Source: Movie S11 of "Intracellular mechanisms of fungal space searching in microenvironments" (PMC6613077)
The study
The authors grow the filamentous fungus Neurospora crassa in transparent microfluidic structures made of the elastic silicone PDMS, film living hyphae by time-lapse laser-scanning confocal microscopy, and ask how constraining geometry affects hyphal growth and the structures inside the hypha.

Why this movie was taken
It is one of the examples of a hypha growing into an obstacle, here a corner formed by two PDMS walls (the two straight oblique lines that meet near the bottom of the frame). The strain, Neurospora crassa GFP (FGSC 9519), expresses GFP-tagged beta-tubulin, so the fluorescence reports microtubules. It is a single panel: the fluorescence, shown in blue to green, is overlaid on a grey transmitted-light image. The caption says only that microtubules are labelled green; the exact meaning of the blue tones is not stated, but green is probably the stronger signal. There are 54 frames; the frame interval is not given and no clock is printed. Scale bar 5 µm.

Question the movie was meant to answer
How do the growth and shape of the hypha, and the distribution of its microtubules, behave when its tip meets a corner?

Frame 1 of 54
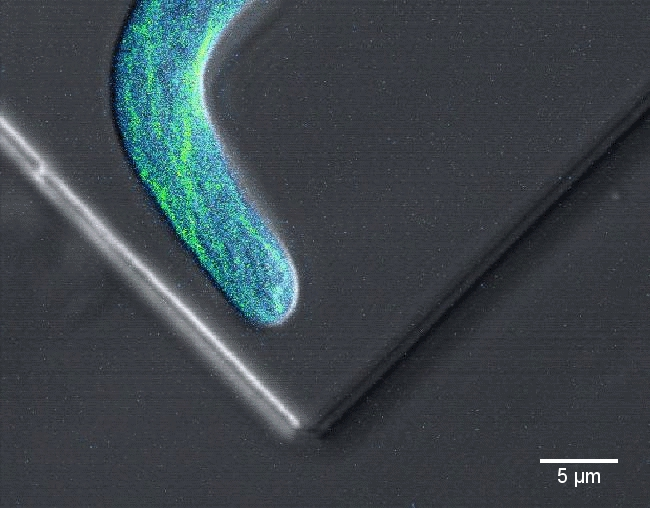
A Neurospora hypha is a walled, turgor-pressurised tube that extends only at its apex. In this fungus, secretory vesicles are known to travel along microtubules toward the tip and gather in the Spitzenkörper, an actin-rich vesicle cluster; its position sets where new membrane and wall are added, and so the direction of growth. Turgor stretches this soft new wall, while the older flanks stiffen and hold their shape. A corner tests this machinery: the apex may stall, deform, turn or branch, and the microtubules may reorganise or keep their old course.

At this point the hypha has a smoothly rounded, slightly tapered apex, the shape expected of polarised growth, although one frame cannot prove extension. The tip is still free, roughly 7 µm from the corner, with its flank about parallel to one wall and a narrow gap between them. The bend behind it records an earlier change of direction, whose cause lies outside the movie. GFP-tubulin forms streaks along the hypha's long axis, strongest on the inner side of the bend and continuing toward the tip, as expected for long-range transport tracks; the diffuse remainder is probably unpolymerised tubulin and out-of-focus microtubules. The Spitzenkörper is not labelled, so its position can only be inferred from where the tip grows.

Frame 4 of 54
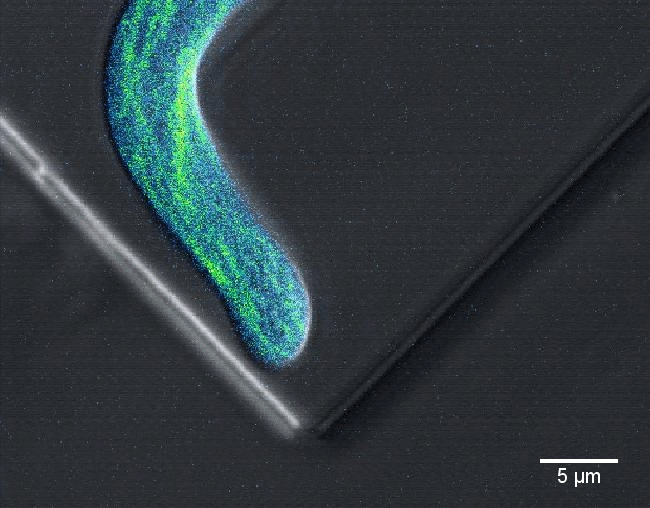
The hypha is now clearly extending: its apex has advanced about 2.7 µm at a fairly steady pace, roughly 0.9 µm per frame, and halved the gap to the adjacent wall, from about 2.3 to 1.1 µm. New growth also points more directly at that wall than the older tube behind it, leaving a shallow kink below the apex. The growth site, and presumably the Spitzenkörper, has therefore probably shifted toward the wall-facing side of the dome. Because this turn began while more than a micrometre of free space remained, wall pressure on the tip need not explain it. The bend behind has also drifted about half a micrometre sideways while the walls stayed still, so the whole tube is flexing or being pushed, which may tilt the tip as well.

GFP-tubulin streaks rearrange between frames but keep a consistent route, hugging the inner side of the bend, then crossing to the wall-facing flank. Such corner-cutting suits stiff filaments taking a short path through a curved tube. Fainter streaks reach the new apical region, so the microtubule array is keeping up with extension.

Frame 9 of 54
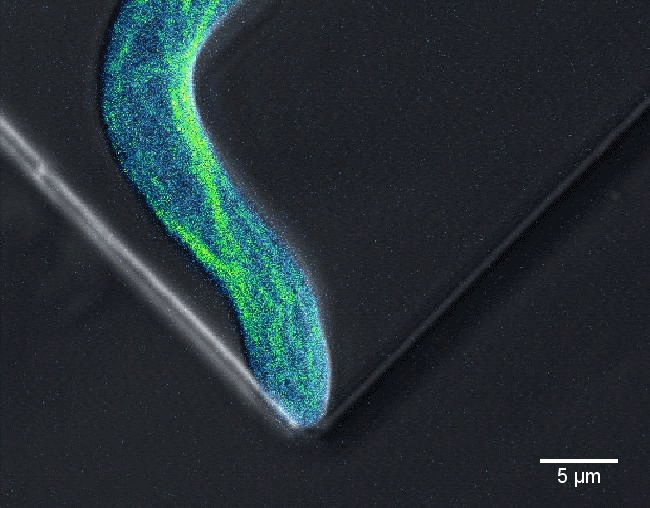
The apex has met the first wall and kept growing, sliding along it into the corner. It advanced about 4 µm at close to its earlier pace, so first contact did not stall extension, although the last step may be shorter. The soft apical wall has yielded: where it lies against the PDMS the dome is flattened, leaving a lopsided, narrower tip. Vesicle delivery to the tip has presumably continued. The PDMS does not visibly yield, while the shank just behind the tip has shifted slightly away from the wall and the bend has bowed further outward. Both movements fit a tube flexing as its tip pushes, though the bend's drift began before contact.

Microtubules keep cutting corners, running along the inner side of the bend and then against the concave, wall-facing side of the new kink. The strongest bundle briefly stopped short of a sparsely labelled apex, but fainter streaks again reach toward the tip, with no build-up at the contact site.

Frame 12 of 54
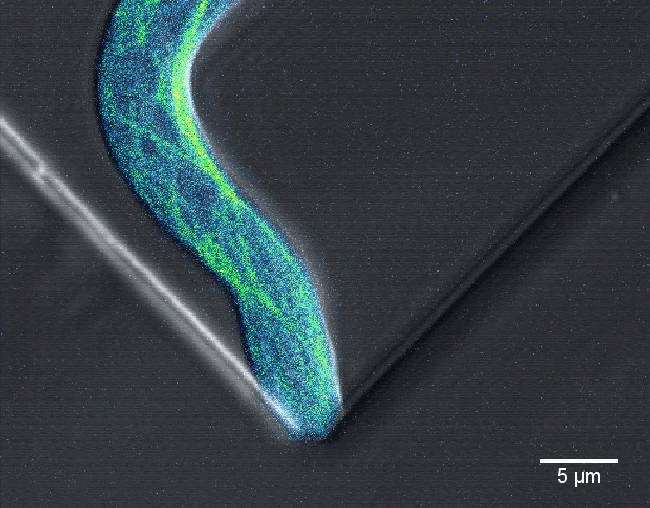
The hypha has wedged its apex into the corner, and its growth has changed from forward extension to filling the space. The tip advances only about 0.9 µm here, roughly a third of its earlier rate per frame, and almost none of that in the last step. Meanwhile the dome broadens by nearly 1 µm: the flank on the first wall stays put while the opposite flank swells out to meet the second wall, leaving a blunt apex moulded by both. Turgor and continued wall delivery are probably stretching the soft apical wall wherever it is still unsupported. The bend behind bows out about 0.3 µm more, as expected if the blocked tip pushes back on the tube.

Microtubules still hug the inner side of the bend and the concave side of the kink, but a streak also runs along the flank facing the second wall toward the apex. A similar streak showed there briefly just before the tip reached the corner, so this route comes and goes. It may prefigure a turn that way, but one streak is weak evidence, and no new growth direction is visible yet.

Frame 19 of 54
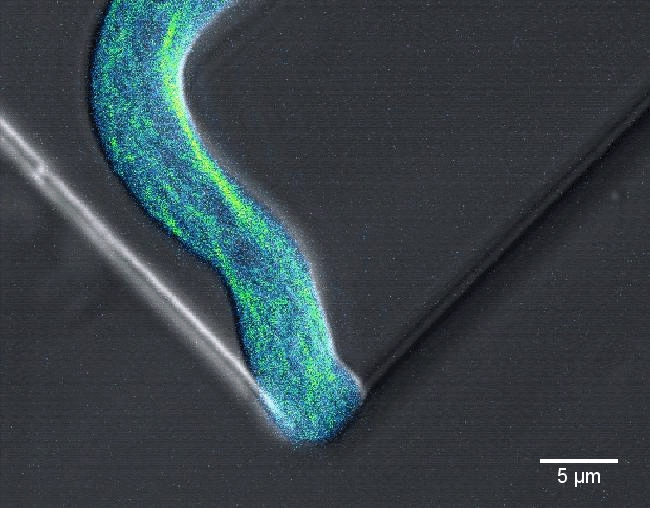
The hypha, blocked straight ahead, is swelling sideways: a shoulder now pushes along the second wall, away from the corner. The apex held nearly the same outline at first, then the flank facing that wall bulged and its edge moved a little over 1 µm along the wall, while the part wedged in the corner barely advanced. This is slow creep, not renewed tip growth at the free-tip pace. The shoulder meets the older flank at a sharp notch, probably where soft apical wall gives way to stiffened wall. Vesicle delivery may have shifted to this side, although turgor stretching the only unsupported part of the dome could give the same bulge. On the first wall there is no matching outgrowth, but the flank near the corner now presses outward and the PDMS beside it begins to give, by roughly 0.2 µm. Whether the shoulder is the old apex turning or the start of a branch cannot be told yet. The bend has bowed out about 0.4 µm more, so the tip probably still pushes against the corner.

Microtubules along the second-wall flank weakened after the first contact with both walls, then became prominent again as the shoulder emerged. They therefore accompany the outgrowth; the earlier streak does not show that they led it. The strong bundle still hugs the inner bend, so the older array keeps its course.

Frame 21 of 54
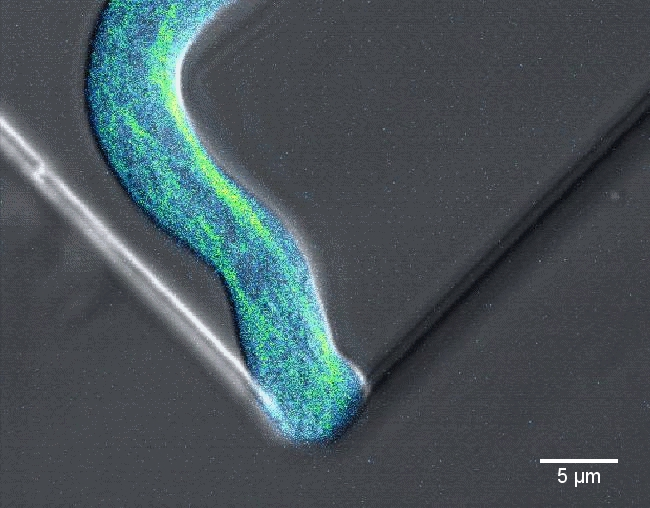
The hypha keeps swelling in its new direction, but slowly: the shoulder gains about 0.3 µm along the second wall in two frames, or 0.15 µm per frame, far below the free tip's earlier 0.9 µm per frame. The notch is not a fixed point: it moves back from the corner by roughly half a micrometre while the wedged end stays put, so the swelling part lengthens on its way past the older flank, or the flank itself is being pushed back. Either fits an older wall that resists stretching and a younger one that yields. The bend bows out by a similar 0.3 µm, so some of the push probably still goes into flexing the tube.

Microtubules now form a clearer streak along the second-wall flank, running past the notch into the base of the shoulder, though its far edge remains sparsely labelled. Tracks that could deliver vesicles there thus follow the outgrowth rather than visibly lead it. Near the kink, the streaks skirt a tubulin-poor oval, possibly a nucleus or vacuole.

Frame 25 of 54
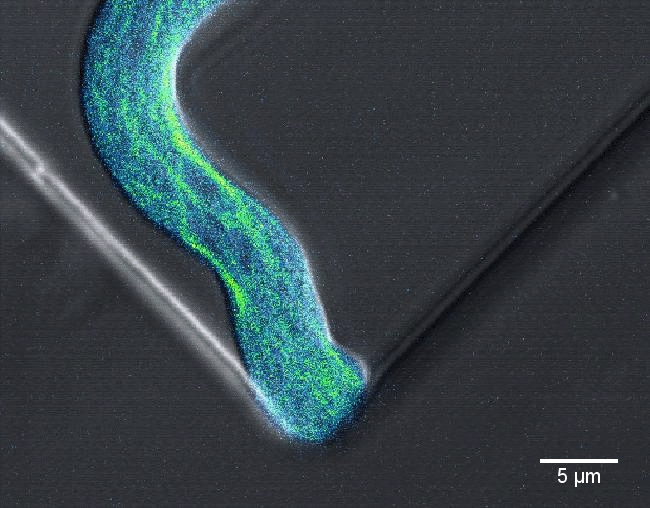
The hypha is still pressing against the corner, and much of its slow growth now seems to push the tube backward rather than carry the apex forward. Over four frames the wedged end does not move and the shoulder gains about 0.6 µm along the second wall, the same slow creep as before. Meanwhile the bend bows out about 0.3 µm more, the notch continues to slip back from the corner, and the shank leans closer to the first wall. Near the corner that wall is itself pushed outward, by now about a third to half a micrometre, while it stays straight farther away. If the end is braced by both walls, new wall added near it would lengthen the tube, flex the freer shank behind and load the elastic PDMS, which fits continued turgor and vesicle supply.

GFP-tubulin signal now extends further into the shoulder, though as a diffuse patch rather than a clear bundle to its edge. The bundle on the concave side of the kink has become stronger, while the inner-bend bundle persists. Between them, streaks part around tubulin-poor ovals, possibly nuclei or vacuoles. The older microtubule route thus holds while growth past the corner stays slow.

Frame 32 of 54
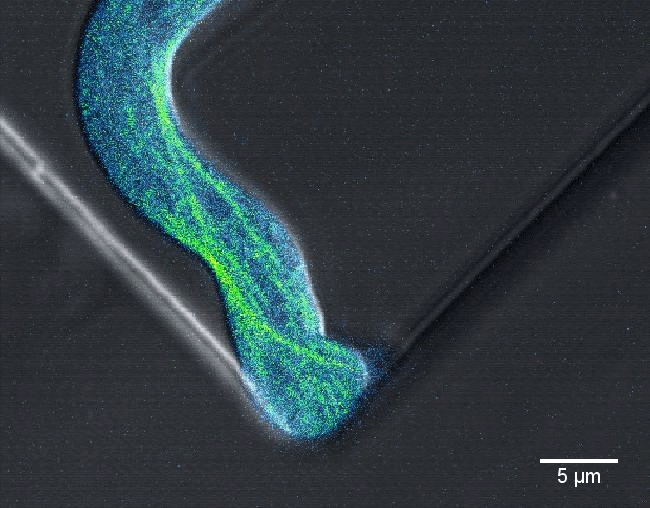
The microtubule array has now followed the swelling: bundles that used to fade out below the apex continue from the concave side of the kink, cross the tube just below the notch and curve into the shoulder. This route recurs over several frames, once almost reaching the shoulder's edge, although it weakens in between, as expected for filaments that keep growing, shrinking or sliding. It again takes the short path, cutting the notch as a new inner corner, and gives motors a plausible direct track to the growth site. Since the shoulder came first, the array more likely adapts to the redirection than starts it.

A new outgrowth appears at the end of this interval. The shoulder's sharp edge creeps on by only about half a micrometre, but from about frame 30 a faint tubulin haze lies ahead of it along the second wall and brightens steeply. It is probably a tip emerging out of the focal plane. Before frame 29 nothing was detectable there, so the outgrowth is recent and follows a long slow phase.

The hypha still pushes itself back: the bend bows out about 0.4 µm more and the notch retreats by roughly half a micrometre, while the wedged end stays put. The shank leans further toward the first wall, and the PDMS beside the corner is now pressed outward by roughly half a micrometre.

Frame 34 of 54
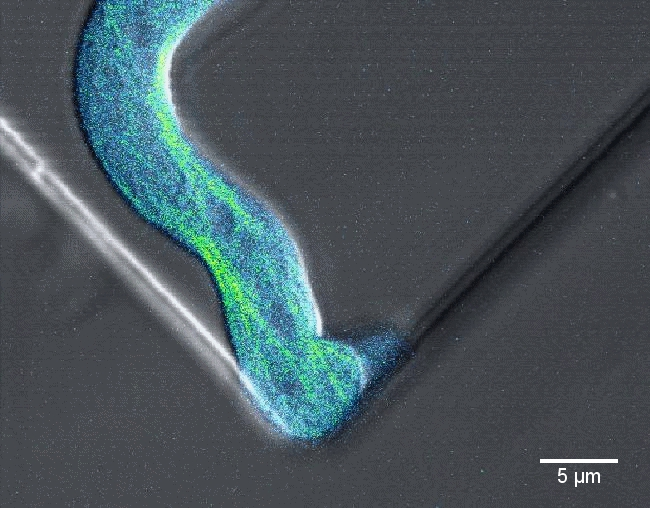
The hypha is now escaping the corner: the faint tubulin haze has advanced about 1 to 1.5 µm along the second wall in two frames, becoming broader and clearer. Its steady, directional spread beside a fixed shoulder edge supports a living tip growing above or below the focal plane. It moves several times faster than the shoulder's earlier 0.15 µm per frame and somewhat below the free tip's pace, although part of the apparent advance may be the tip coming into focus. The slow creep has thus given way to real tip growth from beside the shoulder. The study's own legend calls the outgrowth an orthogonal branch that emerges near the parent apex while directional memory opposes a turn. The shoulder's edge staying sharp and still as the new tip leaves fits that reading, though the origin itself is hidden out of plane.

The wedged end, notch and bend hardly move, as expected if new wall now goes mainly into the escaping tip and pushes the tube back less, though two frames are too few to be sure.

The bundle that curved into the shoulder has broken into shorter streaks, while the one on the kink's concave side persists. Tracks inside the escaping tip are not resolved.

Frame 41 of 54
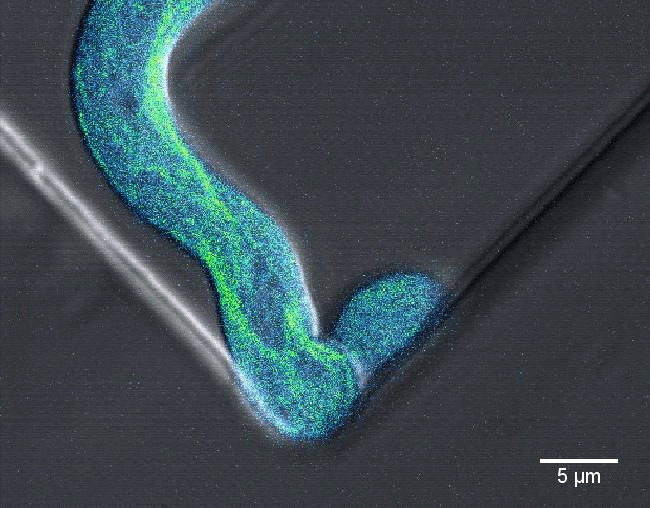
The hypha has escaped the corner with a living tip: the tubulin haze has become a well-outlined, round-ended lobe that advances about 4 µm along the second wall. At roughly 0.6 µm per frame it grows steadily, at about two thirds of the free tip's early pace. The lobe also widens to about 5 µm, close to the parent tube, as if the apex is rebuilding its normal dome and rising into the focal plane. The old shoulder's edge persists beside its narrow base, so their connection probably lies out of plane. A blocked apex left behind as a stub while a new tip grows away is how a branch would look, and another hypha of this study, caught on a side obstacle, does the same in plane. A single apex that turned out of plane is not excluded.

The wedged end does not advance, and the bend bows out only about 0.2 µm, supporting the idea that growth now feeds the new tip. The dent in the first wall grows only slightly and does not relax, so the braced end still presses on it.

Microtubules have gathered into a bright bundle that rounds the notch into the shoulder, converging with the route from the kink. This route could supply the lobe, whose own tubulin signal is still diffuse, without resolved bundles.

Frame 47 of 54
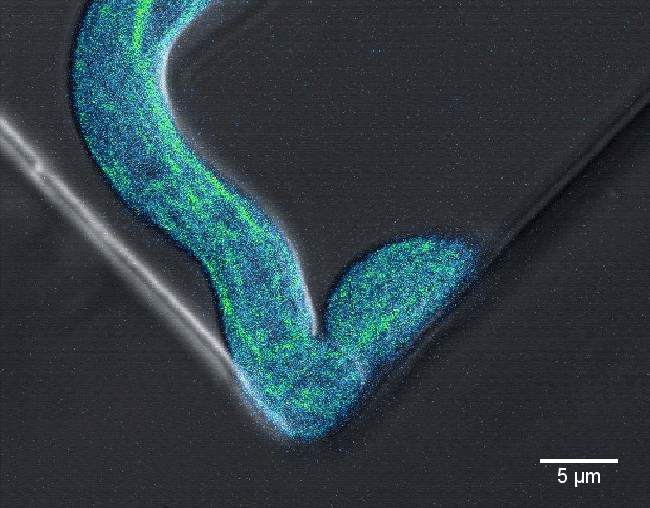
The hypha is consolidating its escape: the new lobe is becoming a full-width tube that grows out along the second wall. Its tip gains about 3.5 µm in six frames, still roughly 0.6 µm per frame, while the wedged end and bend stay almost still, so little push now goes backward. The lobe is flattened against the PDMS and leads on that side, repeating the lopsided dome seen at the first wall. In another hypha of this study, with its membranes stained by FM4-64, a similarly skewed apex carried its bright apical cluster on the wall side. The Spitzenkörper here is therefore probably biased toward the wall too, perhaps holding to its earlier heading.

The lobe's base has also broadened to meet the old tube at the notch, by swelling or by rising into focus. The old shoulder's curved edge still lies between the two, so this contact is not proof of an open, in-plane connection. No second outgrowth appears.

The bundle rounding the notch fades after about frame 44, while fine streaks appear along the lobe's own axis. Microtubules thus probably now extend into the new tube. The inner-bend bundle loosens into weaker streaks, so even this long-lived route is dynamic, unless filaments simply left the focal plane.

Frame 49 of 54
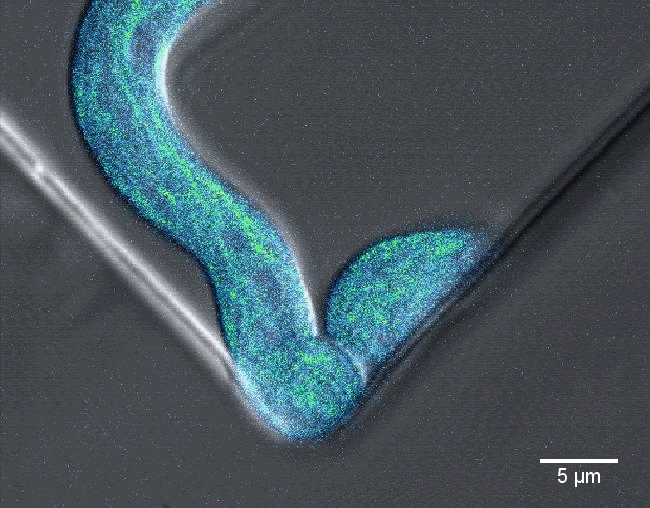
The hypha keeps elongating its new tube along the second wall. Its tip gains about 1 µm in two frames, close to the recent 0.6 µm per frame, while the wedged end, notch and bend stay put. Growth therefore still goes into the escaping tip. The apex has become more asymmetric, with its leading point against the PDMS and the free flank sloping back, so vesicle delivery is probably still biased toward the wall.

The old shoulder's convex edge stands out more strongly between the wedged end and the new tube, partly because the transmitted-light image has brightened. Its curve matches the earlier apical outline better than a flat new septum. The blocked apex thus seems to keep its own wall as a stub, and the new tube probably joins it above or below this plane. That fits a branch from near the old apex, without excluding an out-of-plane turn.

Short tubulin streaks in the new tube now lie nearer its free flank, pointing toward the tip. The kink's bundle persists, while the inner-bend route remains weak, consistent with a dynamic array.

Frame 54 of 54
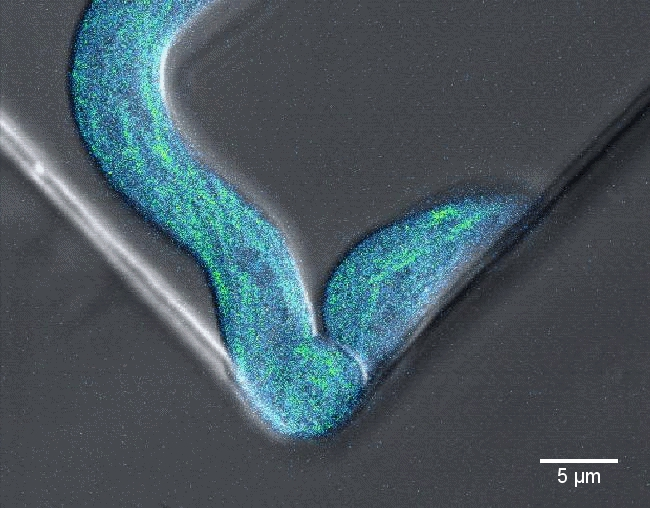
The hypha has left the corner with a steadily growing tip. The new tip advances about 3.4 µm along the second wall in five frames, or roughly 0.65 µm per frame. That is hardly different from its pace since it appeared and about 70% of the early free-tip rate, although the blurred apex limits precision; growth is sustained, but not clearly recovering to full speed. The wedged end, notch and bend hardly move, so growth still goes into the new tube. The apex tapers against the PDMS, as expected if vesicle delivery, and presumably the Spitzenkörper, stays biased toward the wall.

Microtubules now clearly populate this tube: its short streaks have given way to longer bundles running along its axis and converging near the tip, plausible tracks for supplying the apex. They became distinct well after the outgrowth began, supporting an array that follows the new growth direction, though earlier filaments may have lain out of focus. In the older tube, streaks persist at the kink and reappear along the inner bend, so that route had weakened only temporarily. The old shoulder's edge remains sharp and the blocked apex stays behind as a stub, which fits a branch near the parent tip, as the study's legend has it, better than a simple turn.

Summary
The *Neurospora* hypha grows by delivering new wall to a soft apex that turgor stretches, while its older flanks stiffen. The interval is unknown, so times are frame numbers. The free tip advanced about 0.9 µm per frame (1–7), touched the first wall around frame 7 without stopping, and wedged into the corner by frame 12. Forward growth then stalled. A shoulder crept along the second wall at only about 0.15 µm per frame (12–28), while the tube bowed backward and the first wall's PDMS was pressed outward near the corner. A new tip, first out of the focal plane, appeared at about frames 30–32. It became a distinct lobe by 41 and a tapered tube by 54, growing at a steady 0.6 µm per frame, about two thirds of the early rate, while the wedged end stayed put as a stub. Microtubules rearranged continually but kept cutting corners. They reached into the shoulder after it formed, and distinct bundles populated the new tube late (47–54).

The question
A corner stops forward growth without ending it: the apex deforms against both walls (9–12), swells sideways, and after a long slow phase a new tip leaves along the second wall (30–54). The study's legend calls this an orthogonal branch near the parent apex. The old apex's persistent rim and stub fit that, and branching is reported for this fungus where a corner closes other paths [PMC12109565]; the junction itself is hidden out of plane. Microtubules do not pile up at the contacts. They follow short paths inside the bends (12, 25, 41) and extend along the new tube's axis after it has grown out (47–54). This suggests the array adapts to redirection. A second-wall streak at frame 12 preceded the shoulder, but it had also shown at frame 8 and faded at 14–16, so it is weak evidence for guidance. With one hypha and an unlabelled Spitzenkörper, cause remains open.

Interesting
The bend shifted about 2.7 to 2.9 µm sideways, mostly before the new tube was established, and the first wall moved outward by roughly 0.6 to 0.8 µm near the corner but not 16 µm away. Tip and flank pushing against elastic PDMS probably explains both (moderate confidence), though bend drift began before contact. Calibrating the PDMS stiffness would turn the dent into a force; changing turgor would test its source.

The new tip leads against the second wall (47–54), as the earlier tip pressed on the first. In another hypha of this study the Spitzenkörper sat on the wall side of such a skewed apex, and the tube swung back once the wall ended, so "directional memory" may act here too (low to moderate confidence). FM4-64 imaging past the end of the wall would test this.

The shoulder crept for some 16 frames before a tip broke away. It may be stretched apical wall in which a new growth centre had to form (low confidence). Fast z-stacks with Spitzenkörper and wall labels would show whether one growth centre moved or a second arose.

